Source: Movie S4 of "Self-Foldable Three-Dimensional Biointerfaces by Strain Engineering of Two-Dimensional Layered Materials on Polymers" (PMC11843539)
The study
The authors make thin films of a two-dimensional material (graphene, hexagonal boron nitride or molybdenum disulfide) on the polymer parylene-C. The films fold into tubes, called microrolls, when a sacrificial alginate layer dissolves. They test the tubes as scaffolds for cardiomyocytes derived from human induced pluripotent stem cells (line WTC-11).

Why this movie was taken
It is the calcium recording example for the graphene microrolls. Cells were seeded on top of the structures, so they can lie inside or outside the tubes. The tubes have 8 × 8 µm pores every 40 µm. Live cells were loaded with the dye Cal-520 AM (green, reports changes in calcium) and filmed on a fluorescence microscope with a stage-top incubator. Single panel; the tubes are not labelled. Frame interval, total duration and scale are not given for this file.

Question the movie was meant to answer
Does the calcium signal of the cardiomyocytes change over time, where in the field, and does it differ between cells inside and outside the microrolls?

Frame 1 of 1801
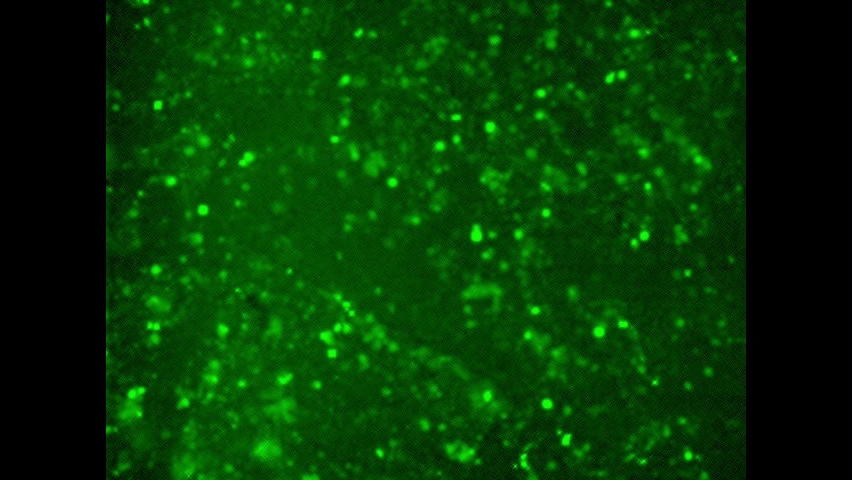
Cardiomyocytes derived from human stem cells are spread over and possibly inside graphene-parylene tubes, and Cal-520 reports the free calcium in their cytoplasm. In such cells, each action potential normally opens L-type calcium channels. The entering calcium triggers further release from the sarcoplasmic reticulum through ryanodine receptors, and the rise drives contraction. SERCA pumps and the sodium-calcium exchanger then clear it. Immature cardiomyocytes often fire spontaneously, and gap junctions can synchronise neighbours, so a coupled sheet should brighten together while isolated cells keep their own rhythm. The recording asks whether cells here cycle calcium, and whether enclosure in a tube, with exchange through its pores and ends, alters that.

At this moment the cells form a sparse, uneven population rather than a continuous sheet. Dim, irregular patches and a few elongated or bent shapes probably are spread cells or small clusters, the likeliest to beat. The many compact, very bright spots may be rounded, stressed or dead cells with high calcium or concentrated dye, or debris; brightness alone cannot separate these. One frame cannot show whether any cell is at rest or mid-transient. Tube walls are not identifiable, and out-of-focus haze hides depth, so inside and outside cells cannot yet be assigned.

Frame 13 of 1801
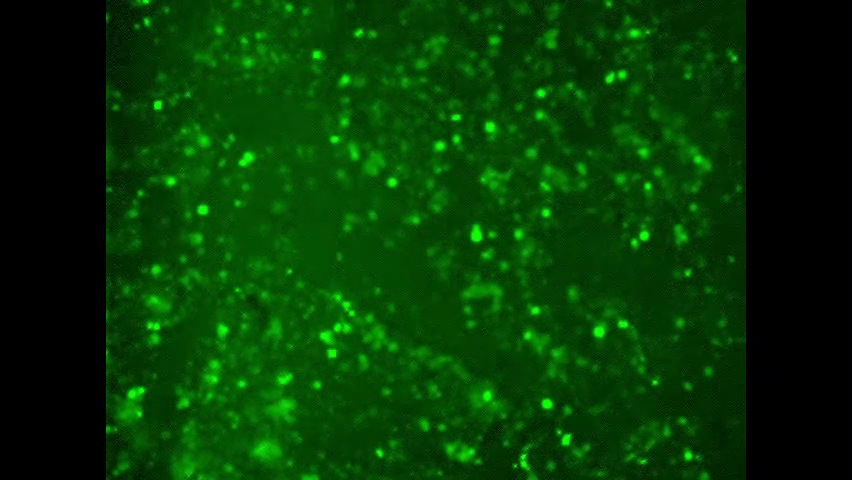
A few cardiomyocytes are already cycling calcium, each at a different point of its transient, while most of the population stays steady. The bracket-shaped patch loses Cal-520 signal gradually from the first frame, so it was probably caught in the clearance phase, with SERCA and the sodium-calcium exchanger lowering a rise that began before the recording. A compact cell near the side edge instead brightens over the first nine or so frames and then turns down. By the end, a compact cell near the branched cluster and a cluster in the densest region have just begun to rise.

These changes are small, and the smoothing between cells after the first frame is probably video compression. Still, each continues in one direction over several frames, as a calcium transient would. Neighbours do not share them, so there is no field-wide beat. None of the active cells visibly shortens.

The broad patch beside the upper crowded region is near rest. Many compact bright bodies stay constant, which fits stressed or dead cells that no longer cycle calcium, although saturated signal would look the same. Inside and outside cells cannot yet be compared.

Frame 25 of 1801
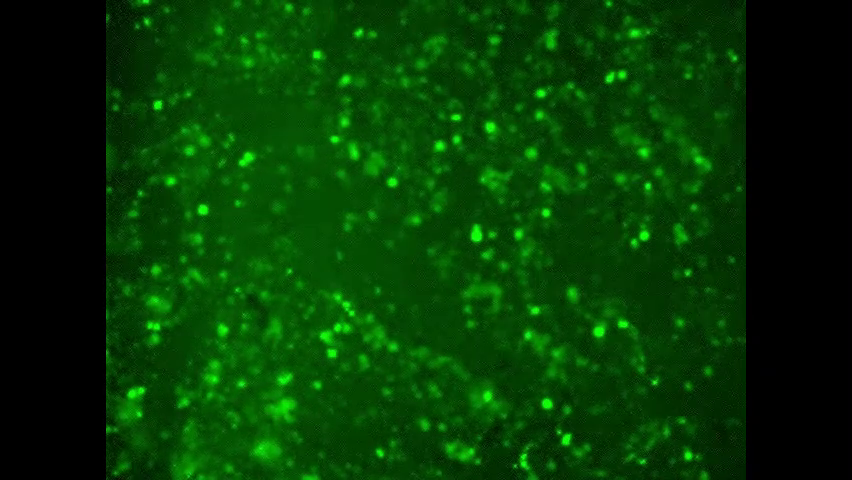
Individual cells and small clusters now raise cytoplasmic calcium while most of the population stays near its earlier level. The strongest change is in a cluster of the densest region, where Cal-520 climbs to a peak around frame 21 and has started to fall by the end. A compact cell near the branched cluster rises over the same frames and holds near its peak. A small cell beside the broad patch brightens too, although the broad patch itself stays at rest. A compact cell to the side of the bracket-shaped patch starts only in the last few frames.

Other cells are returning to rest at the same time: the bracket dims to its low level, and the compact cell near the side edge keeps fading. Rises and falls are therefore mixed across the field, with no wave passing from one cell to the next and no coupled sheet firing together.

These cells are probably electrically isolated, each admitting and releasing calcium on its own rhythm, though a slower signal in a stressed or non-cardiac cell remains possible for any single rise. No contraction is visible. Compact shape does not mean inactivity, since some compact cells respond. Tube position remains unknown.

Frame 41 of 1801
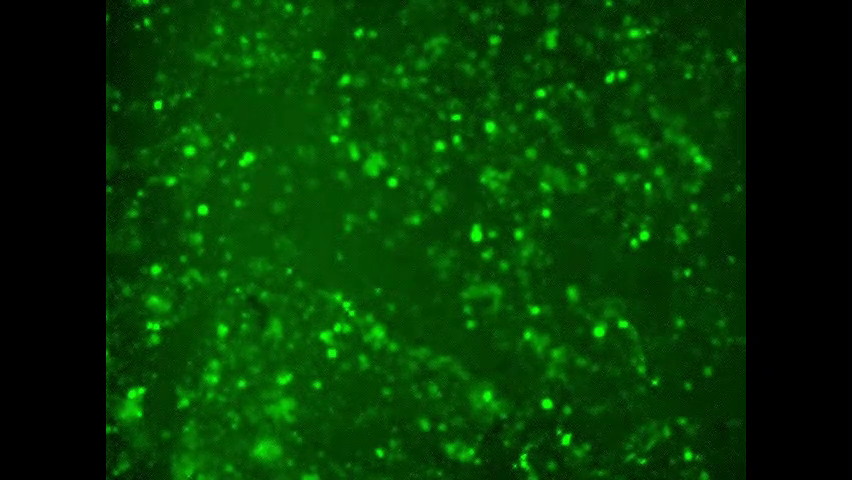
More cells now raise calcium, but at different times and speeds, so the population behaves as separate pacemakers or small coupled groups. The broad patch beside the upper crowded region brightens across its whole area within about eight frames, peaks near frame 33, and has already lost more than a third of its rise by the end. The patch just past the beaded row starts at nearly the same time but climbs more slowly, and is only now at its peak. A compact cell near the side edge rises more gradually still and stays high. Meanwhile, a cluster in the densest region and the compact cell near the branched cluster lose signal.

The fast rise and slower fall of the broad patch fit rapid sarcoplasmic reticulum release followed by clearance by SERCA and the sodium-calcium exchanger, probably shared among adjoining cells. The fading cells are probably in the same clearance phase. No wave connects the two bright patches, so their similar start could be chance, and their different rise times suggest different calcium handling or different numbers of cells. Most bright bodies remain constant. Contraction is not resolvable, and inside and outside cells still cannot be distinguished.

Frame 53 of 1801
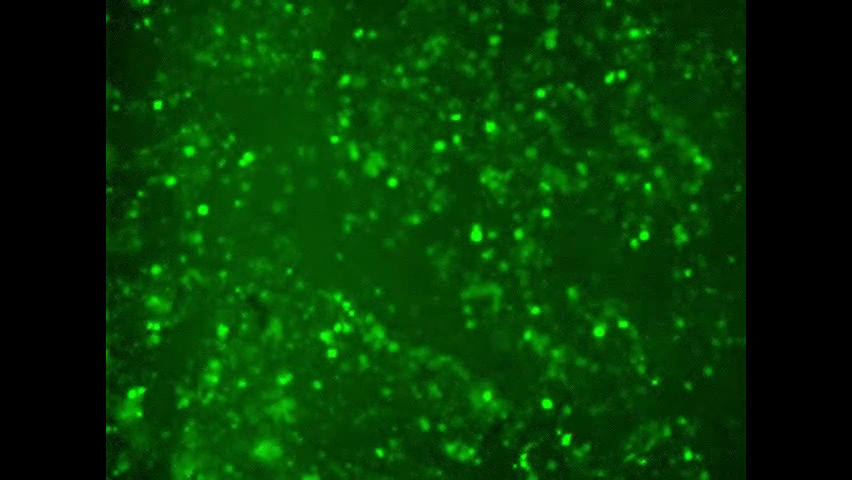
The cells that fired in the previous interval are now clearing calcium. Cal-520 falls steadily in the broad patch beside the upper crowded region, which by the end has lost about two thirds of its rise. The patch just past the beaded row holds its peak for a few frames and then dims as well, having started at nearly the same time but peaked later. The compact cell near the side edge has also passed its peak, while the compact cell near the branched cluster has returned to rest.

This gradual decline is what SERCA and the sodium-calcium exchanger would produce by returning calcium to the stores and out of the cell after a release. It supports the reading of the bright step as a real transient, because a compression update would not decay smoothly afterwards, and it argues against calcium held high in stressed cells.

The bracket-shaped patch stays at rest and the pear-shaped bright body does not change, so no beat runs through the field. No cell visibly shortens. Cells inside and outside the tubes still cannot be compared.

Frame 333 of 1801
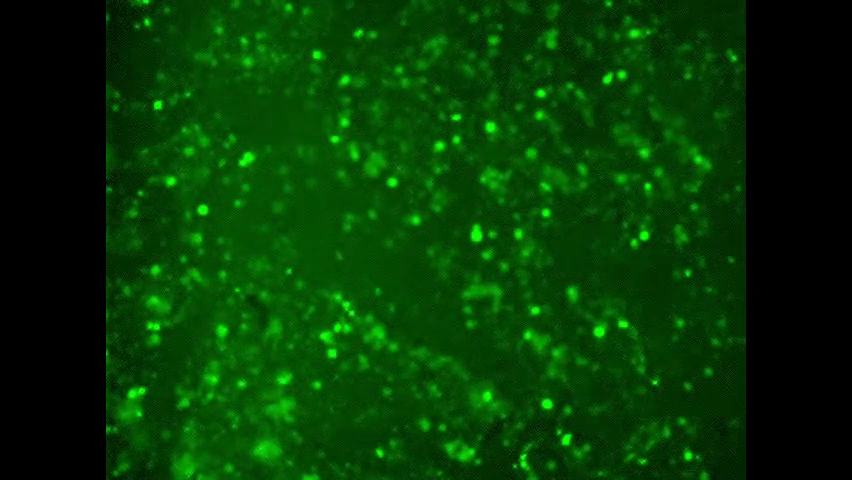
Some cardiomyocytes and small clusters now cycle calcium repeatedly, each on its own beat. The broad patch beside the upper crowded region fires four times in this interval, the last near frame 285. Each time it brightens sharply within about eight frames, then fades over a few tens of frames, while most of its neighbours stay steady. That fast rise and slow return, repeated, fit sarcoplasmic reticulum release through ryanodine receptors followed by clearance by SERCA and the sodium-calcium exchanger.

The bracket-shaped patch fires five times. Its delay after the preceding broad-patch beat shrinks from about 40 frames to about 24, because it runs slightly faster. A fixed conduction delay would not shrink this way, so separate pacemakers with little gap-junction coupling fit better. By the end the bracket is fading again, and a compact cell nearby brightens later still, with no wave joining them.

The pear-shaped bright body and many compact spots stay constant, so they are non-cycling or saturated. Layout and overall signal match frame 53. Tube walls remain unseen, so inside and outside cells still cannot be compared.

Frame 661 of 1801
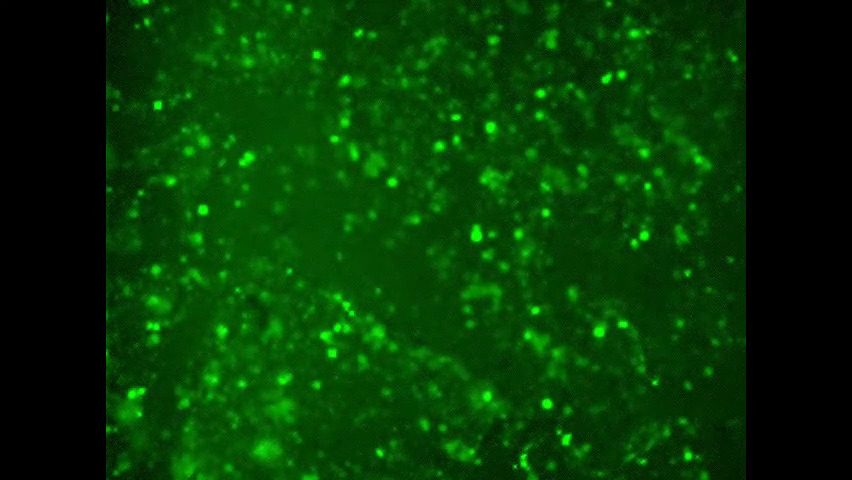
The cardiomyocytes keep cycling calcium, and one cluster that had been silent fires for the first time. The branched cluster jumps in Cal-520 near frame 633, mostly at one end, and is still well elevated at the end, fading much more slowly than the beating patches. It may be a poorly excitable cluster that rarely reaches threshold, or a slow calcium release in a stressed or non-cardiac cell.

The broad patch beside the upper crowded region fires five more times, each with the same rapid rise and slower return to near its starting level. This recurrence supports spontaneous beating over a stress response in that patch, with calcium presumably released through ryanodine receptors and cleared by SERCA and the sodium-calcium exchanger.

The bracket-shaped patch also fires five times. It follows the broad patch by about 24 frames at first, then more closely, and once starts a few frames ahead of it, before trailing again near frame 629. A changing lead argues against the broad patch driving the bracket, although weak coupling between similar rhythms remains possible. No wave crosses the gap.

The pear-shaped body and many compact spots stay constant. Most cells keep their positions, and no contraction is resolved. Tube walls remain unseen, so the inside-outside comparison is still open.

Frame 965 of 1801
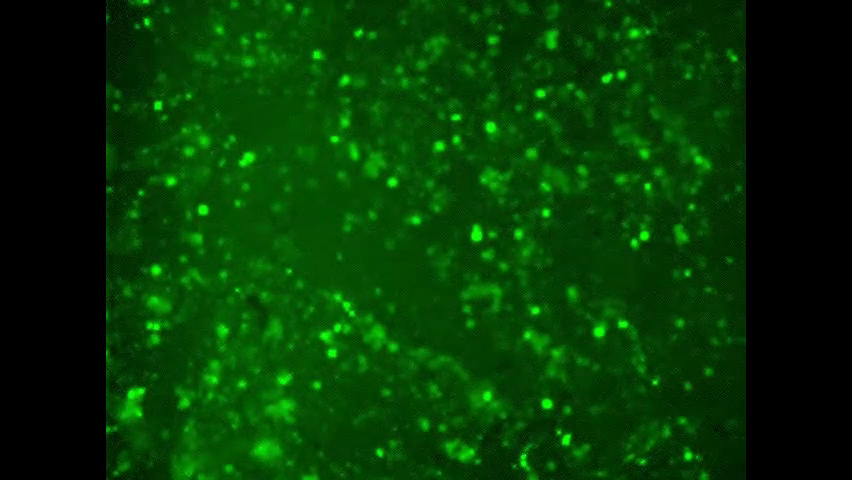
The cardiomyocytes are still firing spontaneously about 300 frames later, and by the end the order between clusters has reversed. The bracket-shaped patch now starts first, and the broad patch beside the upper crowded region follows about ten frames later and peaks only a few frames after it. Earlier in the interval the broad patch led, by up to about 24 frames, and the two then fired almost together. Both keep the fast-rise, slow-clearance form seen before. A compact cell beside the bracket rises only after both have begun to decline.

This sliding order argues against the broad patch driving the bracket with a fixed delay. Separate pacemakers with drifting phases fit better, probably because gaps between the clusters leave them without a continuous gap-junction path, though weak input from unseen cells cannot be excluded.

The branched cluster slowly returns to rest over more than a hundred frames after its single rise and does not fire again, unlike the rhythmic patches. The resting Cal-520 signal of the beating patches is about the same as before, so I see no obvious calcium overload or dye loss in them. The pear-shaped body again does not cycle. Tube walls remain unidentifiable, so these differing rhythms cannot be attributed to being inside or outside a microroll.

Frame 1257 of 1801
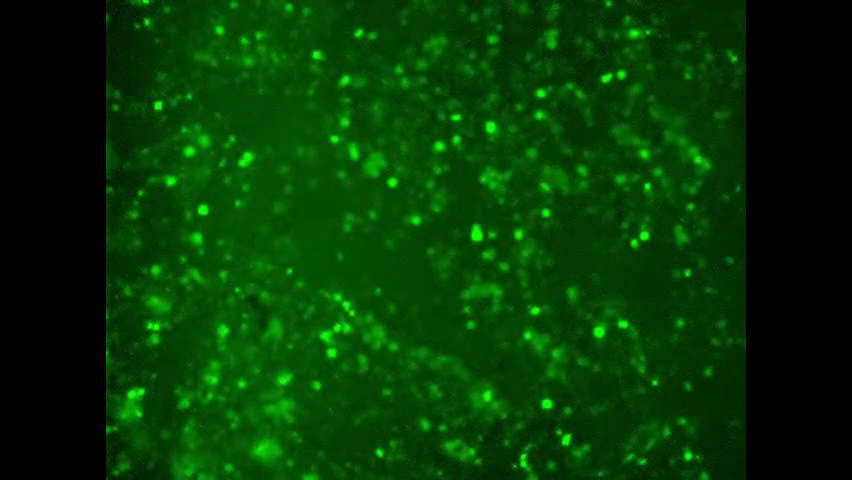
The cardiomyocyte clusters are still firing spontaneously nearly 300 frames later, with the same form of calcium cycle. The broad patch beside the upper crowded region jumps within about eight frames, then fades over the next 20 or so. This fits fast sarcoplasmic reticulum release and slower clearance by SERCA and the sodium-calcium exchanger, both apparently preserved.

The bracket-shaped patch starts about eight frames before the broad patch in this last cycle. Through the five beats of the interval it leads or matches the broad patch, but by anything from zero to about 20 frames. That run of leads could reflect weak coupling, yet the variable gap is also what two independent pacemakers of nearly equal rate would give for a few beats.

One compact cell far from both patches behaves differently. It never fires, but its Cal-520 signal has climbed steadily through the interval. It may be losing control of its resting calcium, or it may be settling into focus; the movie cannot separate these. The beating patches show no such climb, and the pear-shaped body remains constant, so there is no sign of overload across the population. Without visible tube walls, enclosure still cannot be linked to rhythm.

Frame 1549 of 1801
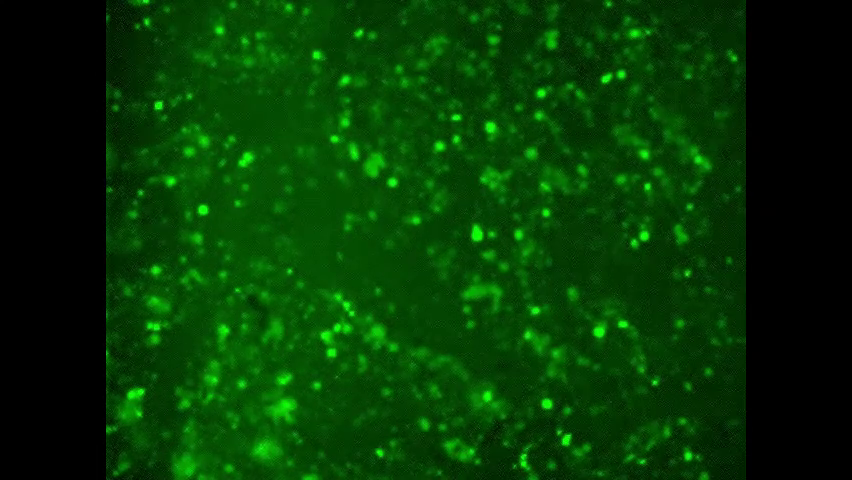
The cardiomyocyte clusters are still beating spontaneously about 290 frames later, and the timing between them has shifted again. The broad patch beside the upper crowded region and the bracket-shaped patch now both start to rise within the same seven or so frames. The bracket seems to peak slightly later, and both are still bright at the end.

Their order has gone from broad patch first, to bracket first, to nearly together, which favours separate pacemakers of similar but unequal rate; weak, intermittent coupling remains possible. A compact cell above the branched cluster peaks while both patches are low, is dim when they fire, and then seems to brighten again, so it probably follows its own rhythm. The patch past the beaded row is bright, dims, then brightens again about 50 frames later, suggesting repeated calcium release and clearance.

Layout and overall Cal-520 signal are preserved, and the pear-shaped body still does not cycle. Without visible tube walls, these phase differences cannot be linked to enclosure.

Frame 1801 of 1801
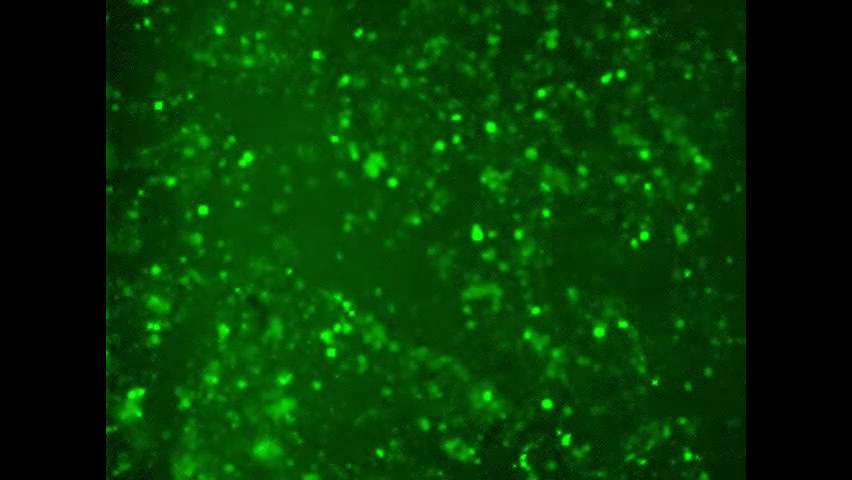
The cardiomyocyte clusters are still beating spontaneously at the end of the recording. The broad patch beside the upper crowded region completes a whole calcium cycle: its Cal-520 signal is high, falls within about a dozen frames, stays low for roughly 25 to 30, then jumps again within about six. That quick return fits renewed sarcoplasmic reticulum release after SERCA and the sodium-calcium exchanger have restored resting calcium.

The patch past the beaded row is brightest while the broad patch is fading, and dimmer when it fires again. At frame 1549 both were bright together, so their phase has drifted, which again favours separate pacemakers with weak or absent gap-junction coupling.

The pear-shaped body never cycles, and the layout is unchanged, so rhythmic cells persist among inactive ones without obvious rundown. The movie therefore shows local, recurring calcium transients, but without visible tube walls it cannot show whether enclosure in a microroll alters them.

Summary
The stem-cell-derived cardiomyocytes behave as scattered cells and small groups that cycle calcium spontaneously, not as one coupled sheet. About one in five of the bright spots (roughly 70 of 370) shows repeated Cal-520 transients, with mean intervals mostly between about 45 and 200 frames. The broad patch beside the upper crowded region fires about 29 times, from about frame 29 to frame 1794, each time rising abruptly and fading over some tens of frames. Its intervals run from 48 to 80 frames (mean near 63), with no change in peak or resting signal beyond about two percent.

The shape of each transient fits fast sarcoplasmic reticulum release, then clearance by SERCA and the sodium-calcium exchanger. In other human stem-cell-derived cardiomyocytes, blockers showed that such transients need L-type calcium entry, ryanodine-receptor release and SERCA, with a contribution from IP3 receptors [PMC3069979]; no blocker was used here. The bracket-shaped patch fires slightly faster than the broad patch (mean near 60 frames), and its phase against it slides through the whole cycle with no preferred value. Beyond immediate neighbours, active sites show almost no common timing. This fits separate pacemakers with little coupling, as low connexin 43 and weak coupling are known in these cells [PMC9031673]. Contraction was not resolved, and no general rundown appeared.

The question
The movie answers this partly. Calcium clearly changes over time: transients recur from beginning to end. Location is also clear: activity is confined to particular patches and single cells spread over the field, including the broad patch, the main bar of the bracket (its short arm stays flat) and the patch past the beaded row, while the pear-shaped body and most compact spots stay constant. The inside-outside comparison is not answered, because tube walls cannot be identified with confidence. The study's recording in the next file shows tubes as straight bands; here the straight beaded row may follow one, but that is a guess. Differences between clusters cannot be assigned to enclosure or to graphene, and without a frame interval no rate per minute can be given.

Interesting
First, rhythms differ greatly between cells in one dish. A compact cell above the branched cluster fires every 40 to 48 frames, nearly like a clock, while the broad patch varies about 1.6-fold. A small cell directly beside that patch fires in bursts on a raised plateau with long pauses, and the branched cluster fires once, near frame 633, with a very slow decay. I am confident of these patterns, not their cause; nodal-like or immature types, store leak or damage are possible. Beat-to-beat variability is normal in such cells, and ivabradine altered it in one study but not in another [PMC6773847]. Ryanodine slows as well as shrinks the transients [PMC3069979], so combining ivabradine and ryanodine in timed recordings would test how membrane and store share the pacing.

Second, the broad patch brightens across its full width with no visible delay, yet the small cell beside it keeps a different rhythm. The patch may be one cell or a gap-junction-coupled cluster bounded by poor contacts. The boundary is clear; its basis is not. Carbenoxolone, with connexin 43 and troponin T staining, would test this.

Third, steady bright bodies lie among beating cells, and one compact cell brightens slowly over the second half without firing. They may be dead, overloaded, non-cardiac or partly saturated, and the slow riser may only be settling into focus. A viability dye, shorter exposure and field pacing would distinguish these. Imaging tube walls at the same time would show whether silent cells favour one side.

